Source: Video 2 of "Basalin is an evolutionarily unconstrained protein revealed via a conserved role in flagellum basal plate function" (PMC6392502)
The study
The authors study basalin (Tb927.7.3130), a Trypanosoma brucei protein of the transition zone at the flagellum base. They also study LmxM.22.1070, the Leishmania mexicana gene at the matching chromosome position, whose sequence is very different, and ask whether the two genes are related in function.

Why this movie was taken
It compares live L. mexicana promastigotes of four lines, labelled in the frames. Top left: Parent (CAS9/T7 cells). Top right: LmxM.22.1070 KO, gene deleted with CRISPR/Cas9. Bottom left: LmxM.22.1070 addback, the knockout given the gene back on an episome. Bottom right: Tb927.7.3130 addback, the knockout given the T. brucei gene by the same system. No fluorescent marker is shown; the grey image appears to be phase contrast. The methods give an inverted phase-contrast microscope, 100 ms exposure at maximum frame rate, for time-lapse movies. No clock or scale bar is printed; exact frame interval and total duration are not stated.

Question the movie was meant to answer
Do cell movement, cell shape and the visible flagellum differ between the four lines, and if so how?

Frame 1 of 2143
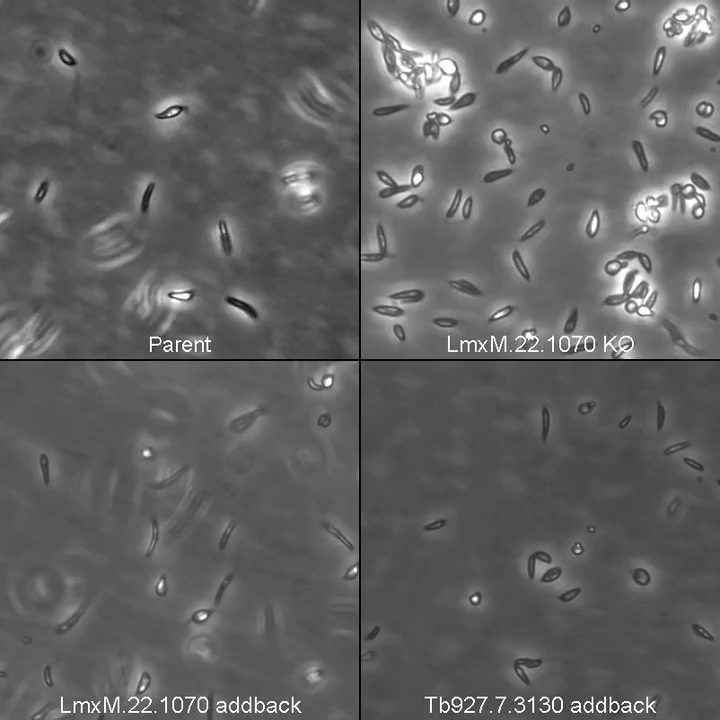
A Leishmania promastigote normally swims with one flagellum at its anterior end, where dynein-driven bending waves running from tip to base pull the cell body along. From other work, the 9+2 axoneme grows from a basal body through a transition zone, with the central pair beginning near the basal plate. Losing a protein needed there could leave a short or paralysed flagellum while the cell survives. The two addbacks test whether the native gene, or the divergent trypanosome gene, restores function.

A single frame cannot show swimming, but it hints at where cells spend their time. Parent and LmxM.22.1070 addback cells are slender and spread through depth, some sharp and others blurred out of focus, as expected of swimmers. Knockout cells lie mostly in one plane, many of them shorter and plumper, with bright clumps of rounded and elongated cells; they have probably settled, and the clumps could reflect adhesion or incomplete separation after division. Tb927.7.3130 addback cells are also mostly in one plane, with small groups, so they resemble the knockout more, although they are sparser, which may only reflect loading. Flagella are too thin to score reliably here: no long one is evident on the knockout cells, but few are clear on parent cells either.

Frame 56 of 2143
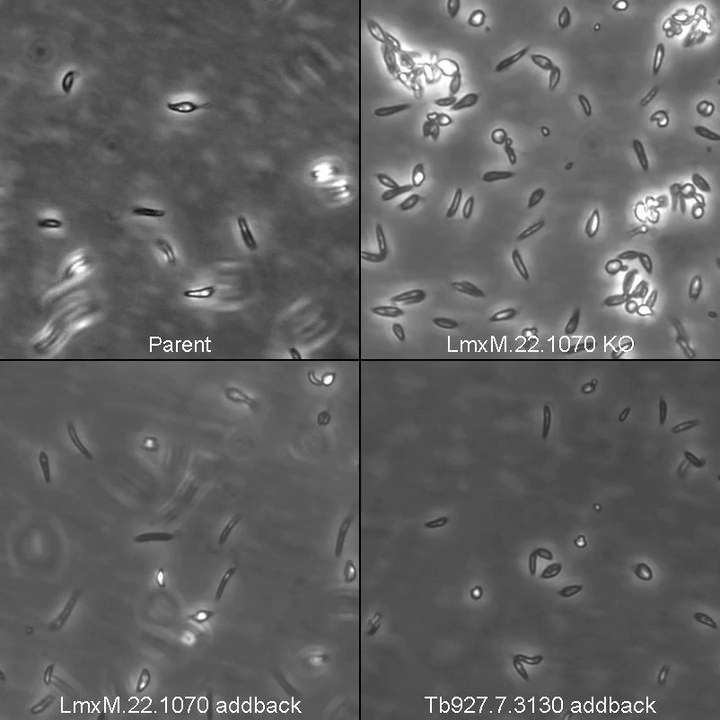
Flagellar beating is probably steering the parent cells, because neighbours take different paths rather than moving as a group. One small parent cell near the left edge swims about three-quarters of a clockwise loop, its neighbour swings from upright to nearly horizontal, and another swims out past the lower edge. Several other parent cells share a slower sideways drift, so displacement alone is not swimming. One bright cell shows a thin extension at one end, probably its flagellum.

Knockout cells and their clumps barely move, only jiggling or rolling slightly, which supports the reading that they have settled without effective propulsion. In the LmxM.22.1070 addback, one long cell sweeps along a smooth arc for more than three body lengths, first leftward and then up, which no drift shared with its still neighbours could produce. Another swings about a quarter turn and several stay put, so the native gene restores swimming in at least some cells.

Tb927.7.3130 addback cells mostly shift the same way, together with small particles. The larger shift of a defocused cell fits faster flow away from the glass, so this is drift, with no clear rescue so far.

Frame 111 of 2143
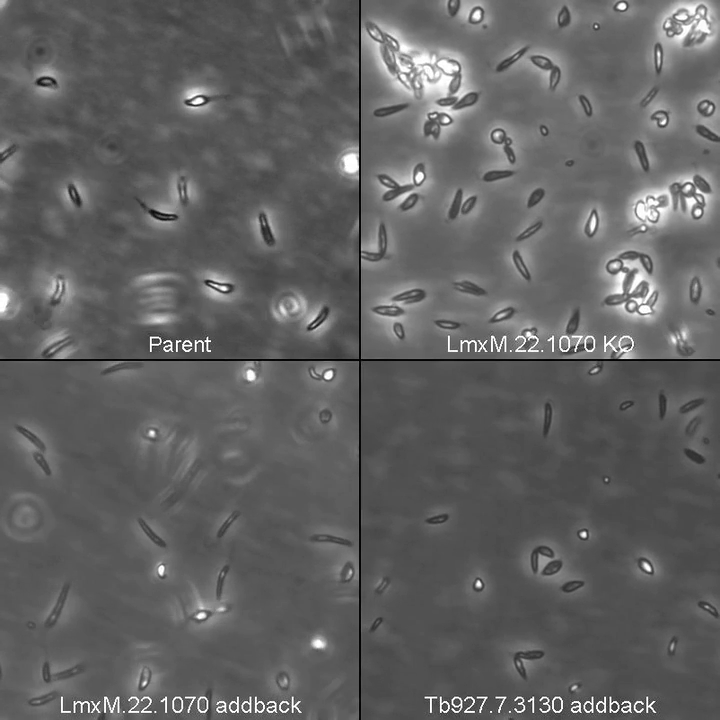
Parent flagella are changing shape, now directly visible: one cell in mid-field carries a long, thin flagellum that is curled at one moment and straighter soon after, while its body rocks and then curves. Dynein-driven sliding of axonemal doublets would bend the flagellum this way, and the body probably rocks in reaction. What shows is the slower change in posture: from other work the tip-to-base swimming beat runs at about 20 to 25 Hz (PMC7595685), so a 100 ms exposure blurs single waves. This cell gains little ground beyond the shared drift, so bending does not always mean progress. A cell nearer the left edge turns through a looping path, and another advances against the drift. The bright cell's extension persists and lengthens in view, supporting its identity as a flagellum.

LmxM.22.1070 addback cells also reorient strongly, and one long cell curves up and out of the field over more than three body lengths, strengthening the case for rescue.

Knockout cells hold their positions. Tb927.7.3130 addback cells shift mostly with the flow, a free particle outpacing them, and one small cell's rotation could be passive tumbling. Their V-shaped pairs stay joined, perhaps unseparated daughters.

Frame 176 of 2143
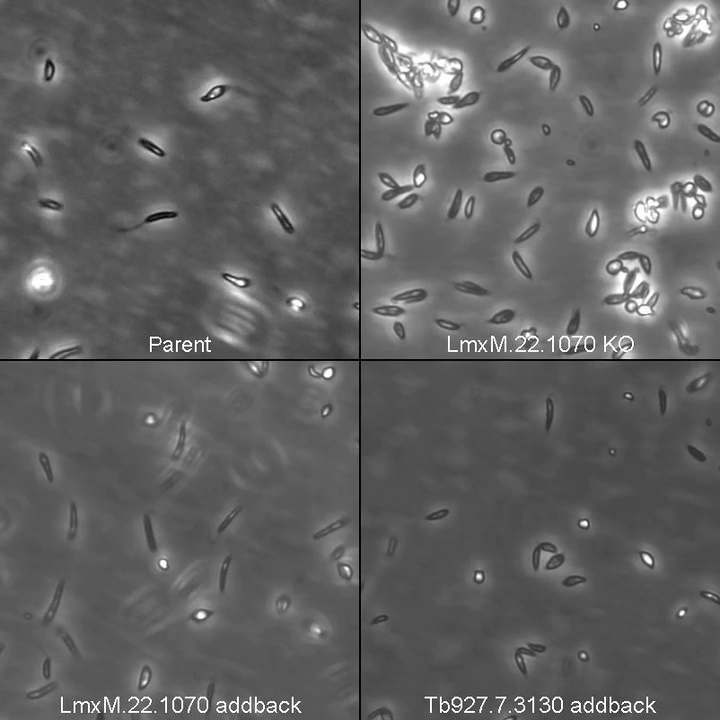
Parent flagella are probably pulling their cells along, flagellum first. The cell in mid-field keeps reshaping its flagellum, from curled to wavy to almost straight. Its body holds its place while passive neighbours drift past, so relative to the fluid it moves toward its flagellum. Another parent cell, near the lower left, shows a curled flagellum at its lower end and then swims out in that direction. The cell above mid-field also advances against the drift, bending as it goes. The bright cell moves only with the drift.

In the LmxM.22.1070 addback, one long cell swims in from the top and curves downward, and another enters from the left and overtakes its still neighbour. Each covers more than three body lengths along a clockwise arc, so rescue now includes sustained travel.

Knockout cells stay put; one near the right edge turns about a quarter turn without advancing, probably passively. Among Tb927.7.3130 addback cells, one rises about as far as a free particle, suggesting flow, while a joined pair changes its angle without separating.

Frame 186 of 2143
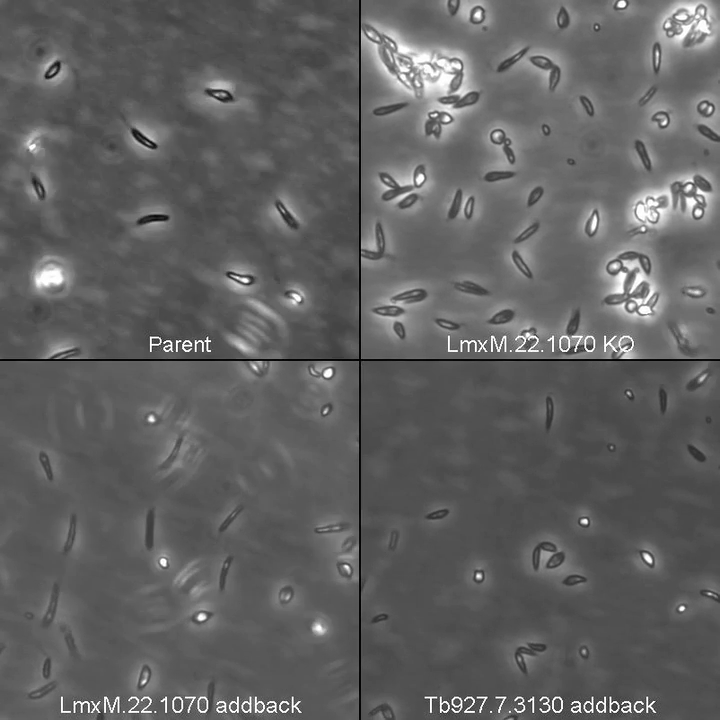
Two parent cells now show flagellum-first swimming more directly, which supports the earlier inference. The cell above mid-field reveals a thin flagellum at its leading end and advances that way with its body bowed, while the mid-field cell also moves toward the end that bore its flagellum. Both go against the drift carrying their neighbours, so propulsion must come from their own beating. The left-edge cell turns steeply while advancing, and the one above it shortens to a bright spot, probably tipping end-on. The bright cell, previously only drifting, swings its body as its flagellum drops from view; it may be beating or just rolling.

LmxM.22.1070 addback cells keep pivoting and bending, and one slides about a third of a body length, consistent with restored beating.

Knockout cells and clumps stay put. Tb927.7.3130 addback cells barely shift, with the largest displacement resembling that of nearby particles, and their joined groups keep their arrangement, so there is still no sign of rescue.

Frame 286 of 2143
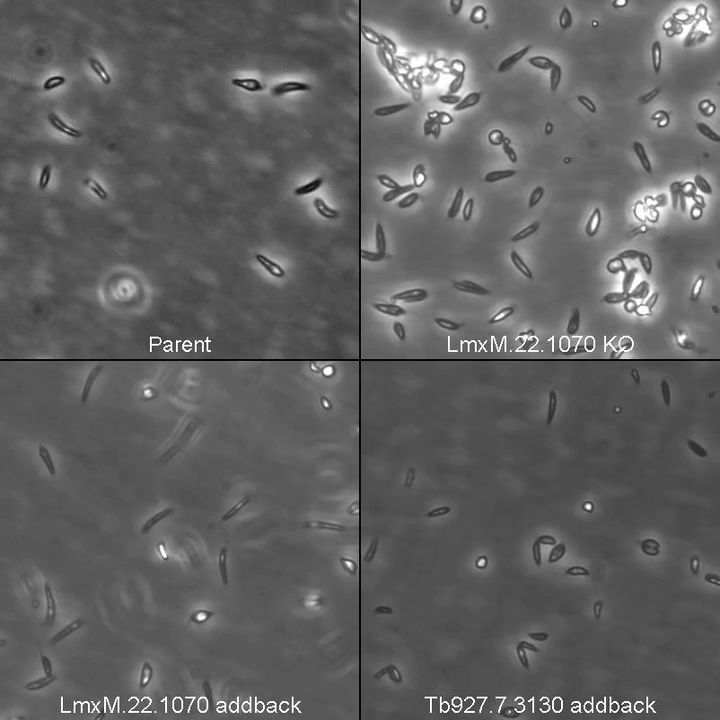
Parent cells are combining straight runs with tight turns, all apparently driven by the flagellum. The cell above mid-field and the mid-field cell both advance against the drift with a thin flagellum leading. A third, formerly blurred near the lower right, swims up more than three body lengths along a clockwise arc, also flagellum first, and a fourth, large cell enters from the right edge and runs straight against the drift toward the bright cell. The left-edge cell completes nearly a full clockwise loop and returns close to its start, probably through an asymmetric beat or a wall effect. The cell above it regains its elongated outline, supporting the end-on reading. The bright cell only drifts and rotates.

In the LmxM.22.1070 addback, one long cell curves along the upper field and swims out over more than four body lengths, and a second swims down and out past the left edge over about three. Both arcs are clockwise, as in the circling parent cell, so rescued cells swim and turn like the parent line.

Knockout clumps hold still; a few single cells turn or tilt without travelling. Tb927.7.3130 addback cells all shift in one direction. Even a joined V-shaped pair travels about as far as a free particle, so flow explains the movement and rescue remains absent.

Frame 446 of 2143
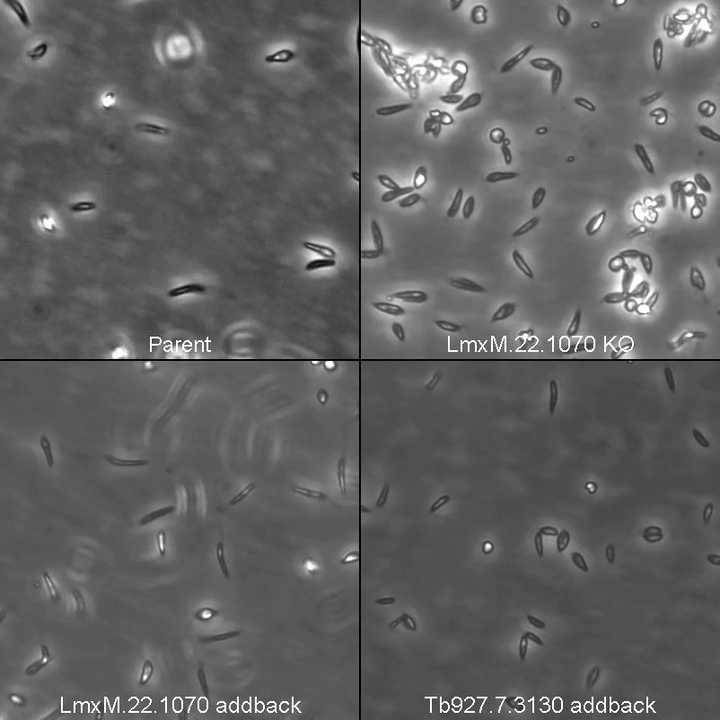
Parent flagella now sustain a long run as well as repeated circling, so their beat carries cells right across the field. The large cell that came in from the right edge slides past the bright cell, advances about eight body lengths against the drift, then veers and reaches the upper-left corner. The small left-edge cell keeps looping clockwise, so its earlier turn was no single reorientation; a persistently asymmetric beat or interaction with the glass may hold it in circles. Another parent cell enters from below and curves across the lower field, while the bright cell still only drifts.

In the LmxM.22.1070 addback, one long cell re-enters from the top and sweeps clockwise down and to the left, retracing the arc on which a cell left earlier; it is probably the same cell on a wide loop. Another enters from the right edge and crosses the lower field by nearly five body lengths. Several neighbours stay put, so recovery is real but uneven.

Knockout cells and clumps hold position. One near the right edge shows a thin extension, perhaps a short flagellum or just a tapered end, with no beating evident. Tb927.7.3130 addback cells move the same way at different rates; the faster ones resemble a free particle, fitting flow rather than rescue.

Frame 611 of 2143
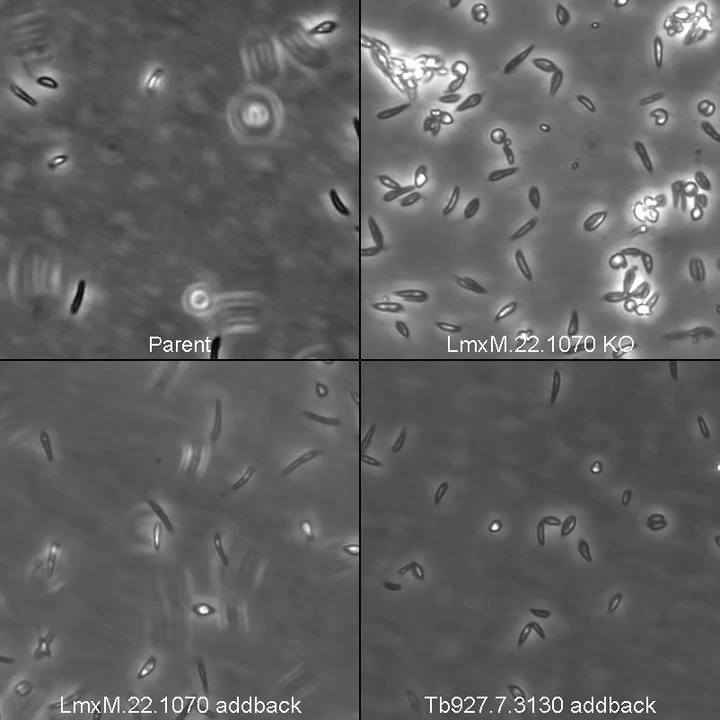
Parent cells are turning in wide clockwise arcs under their own power. The arcs fit a beat that is stronger on one side, though a cell rolling near the glass could also follow a curved path. One cell leaves its drifting neighbour at the right, swings upward, then doubles back, while a second traces a similar arc above it. The left-edge cell still circles. Another parent cell swims about four body lengths against the drift, its flagellum leading in mid-run. The bright cell tips flat and shows its curved flagellum, yet only drifts.

In the LmxM.22.1070 addback, one long cell crosses the whole lower field and leaves past the left edge, about seven body lengths, while the looping cell swims out over the top; one cell pivots steeply in place and several stay put. Rescue is therefore strong in some cells and weak or absent in others.

Knockout cells barely move. The right-edge cell whose extension I called a possible flagellum now appears as two parallel bodies, probably unseparated daughters, weakening that reading.

Several Tb927.7.3130 addback cells travel about two body lengths, but along nearly identical paths without turning. This fits faster flow away from the glass, not swimming.

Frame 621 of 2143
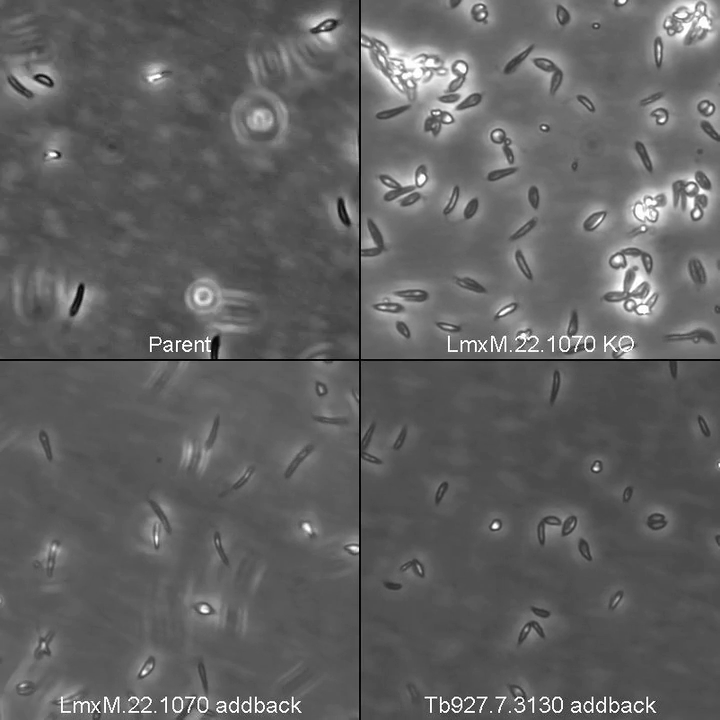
Parent cells are turning and tilting individually, most simply because each flagellum generates its own torque. The panel cuts briefly to another field, then returns to the same cells close to where they were, so their identities carry across. One swings from steep to nearly flat, the small circling cell foreshortens, probably tipping toward end-on, and the right-edge cell becomes more upright as it moves. Their displacements differ in direction, so one shared drift cannot explain them all. The dark lower-left cell now shows a faint extension at its lower end, possibly a flagellum, but no wave.

LmxM.22.1070 addback cells pivot too: one long cell bends as it shifts, its neighbour steepens, and another leaves the field, consistent with restored beating.

Knockout cells hold still, except that one near the lower edge shifts into a clearer, tapered outline, without evident beating. Tb927.7.3130 addback cells barely shift and keep nearly the same orientations, so still no rescue is visible.

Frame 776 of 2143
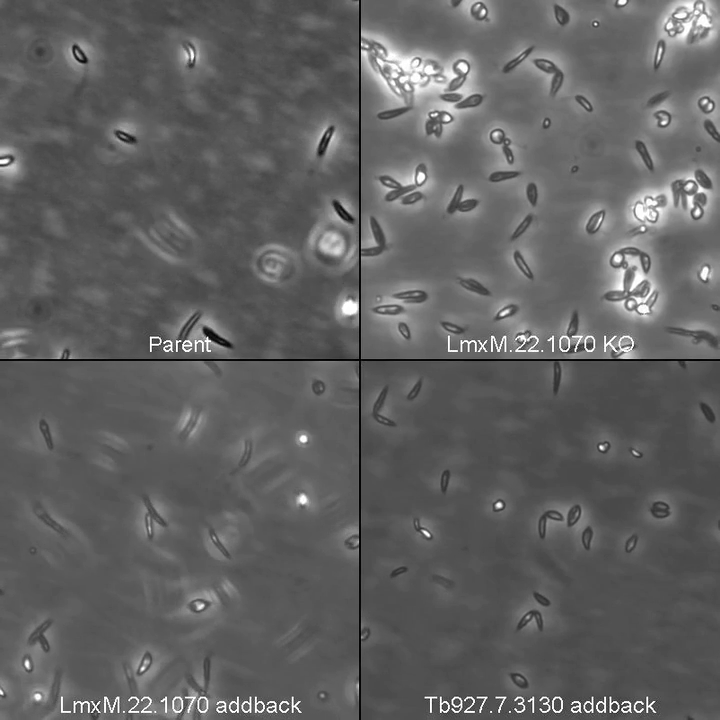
Parent cells show both swimming outcomes in this interval. One enters from the right and crosses about six body lengths along a smooth path, and partway it shows a long, thin flagellum at its leading end. That fits the known tip-to-base waves, which pull the body forward. The right-edge cell instead completes a clockwise loop and returns close to where it began. The small left-edge cell, rather than just reorienting, keeps circling clockwise for well over a turn while its loop shifts inward. Two cells now hold the same kind of loop, probably from an asymmetric beat or from rolling near the glass.

In the LmxM.22.1070 addback, one long cell again sweeps clockwise through the upper field and out over the top, about four body lengths, on the arc used before. Others come, go or hold their places, so rescue remains uneven.

Knockout clumps stay put. Two neighbouring cells come into contact, and the pair near the right edge shrinks to a bright spot, probably rolling end-on passively.

Tb927.7.3130 addback cells shift in broadly one direction by unequal amounts. The farthest moves two to three body lengths steadily while tumbling, and a V-shaped pair travels still joined, which fits flow rather than restored beating.

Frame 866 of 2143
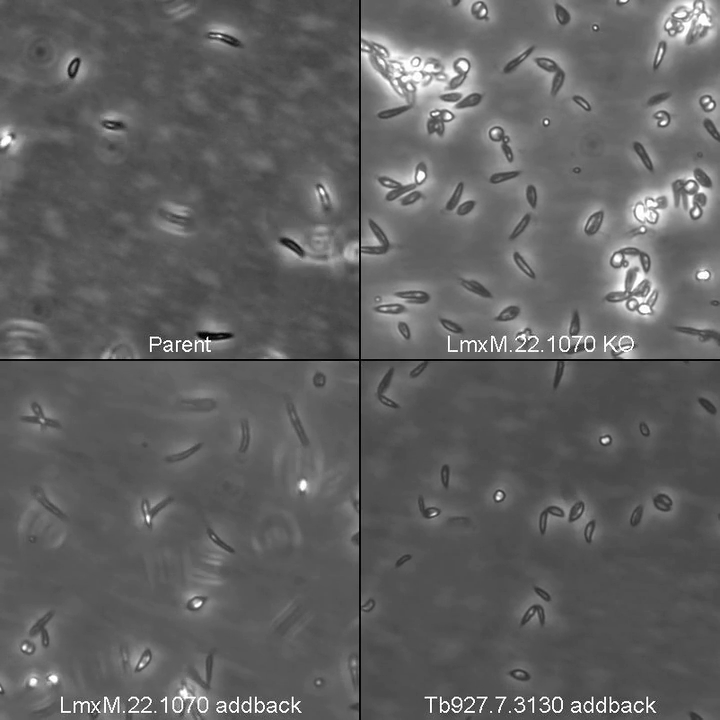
Two parent cells are circling in the same sense, which fits a curved beat interacting with the glass better than random reorientation. The one left of centre, the small cell that circled near the left edge before, completes nearly a full loop and returns close to its start, while the right-edge cell makes a U-turn over another cell; both turn clockwise. In other flagellated swimmers, body rotation near a wall gives circles of one handedness, but two cells cannot settle the cause. A defocused parent cell tips through end-on and back, though that could be tumbling.

In the LmxM.22.1070 addback, one long cell enters from the top and curves clockwise through nearly four body lengths, another swims in from the left edge, and one member of a touching pair pivots sharply, so restored swimming continues and shares the parent's turning sense.

Knockout cells stay put; the two that came into contact have separated again, suggesting passive jostling rather than firm adhesion. Tb927.7.3130 addback cells drift one way, some rotating, and their joined pairs remain joined, with no clear self-propulsion.

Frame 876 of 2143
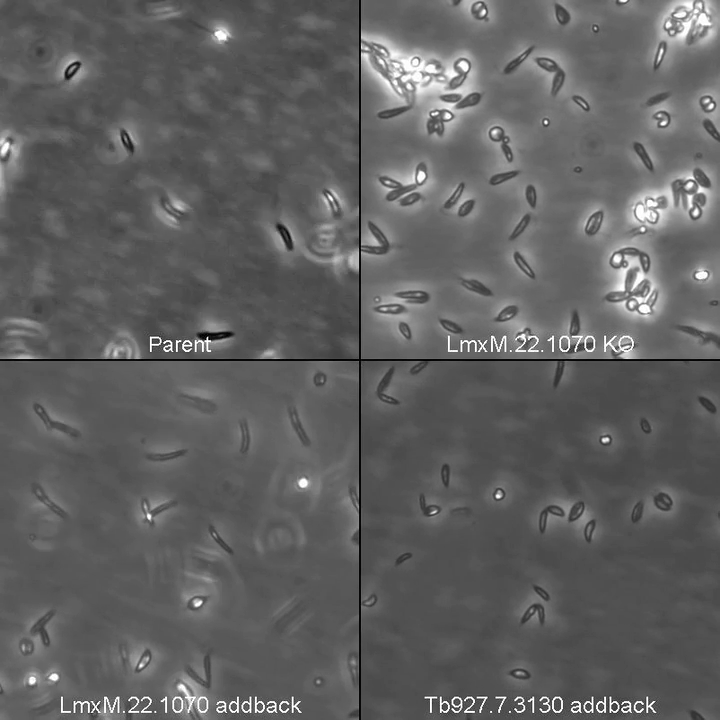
Individual parent flagella are turning their own cells. In cells present at both ends (the panel again cuts briefly to another field), the cell left of centre swings from flat to steep while moving almost a body length, and the right-hand cell steepens while shifting the opposite way. Both turn clockwise, adding modest support for a shared turning bias, though the interval is too short to show circles. The uppermost cell shrinks to a bright spot, probably tipping end-on. A thin flagellum now extends sideways from it, so it is probably bent relative to the body. The dark cell near the lower edge hardly moves, so motility varies even among parent cells.

In the LmxM.22.1070 addback, two crossed cells open into a nearly end-to-end pair, and a long cell flattens as it advances roughly half a body length, consistent with restored beating.

Knockout cells hold still, and Tb927.7.3130 addback cells make only slight shifts, so no rescue is visible.

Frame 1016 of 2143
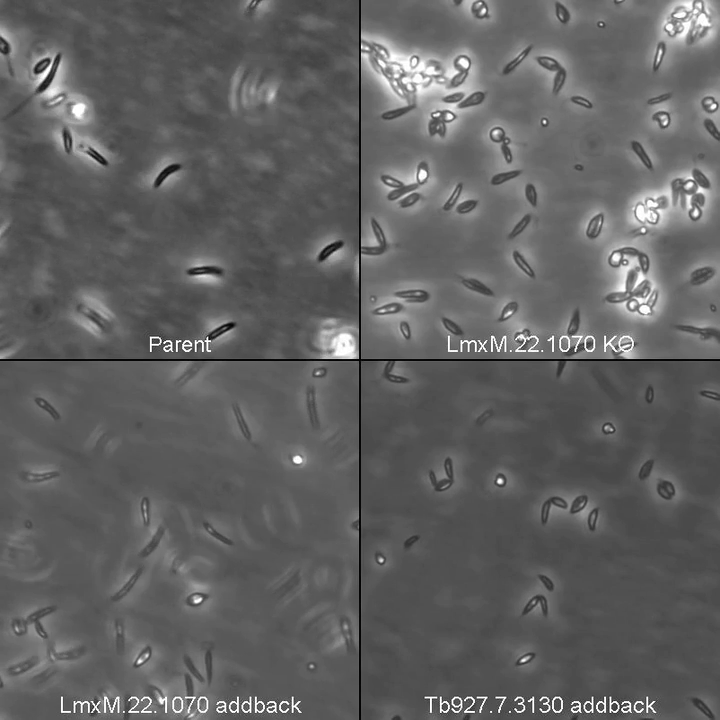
Parent cells are sharing a turning bias: at least five curve clockwise as they swim, which fits a beat that rolls the body near the glass and strengthens the wall explanation, though intrinsic beat asymmetry remains possible. The cell left of centre completes about one and a half tight loops, and the right-hand cell about three-quarters of a wider one. Two cells from the lower edge arc up and to the right, each covering roughly five body lengths, one of them coming into focus with its thin flagellum leading. The cell near mid-field moves off toward its flagellum too. The dark lower-edge cell only tilts in place.

In the LmxM.22.1070 addback, one long cell swims from the upper left down through mid-field in a clockwise arc of about six body lengths, and another curves clockwise out over the top. The nearly end-to-end pair has parted, so that contact was transient between motile cells.

Knockout cells stay put. Their right-edge bright spot again shows two parallel bodies, supporting passive rolling. Tb927.7.3130 addback cells all shift upward, by up to about two body lengths without looping, so flow still explains them.

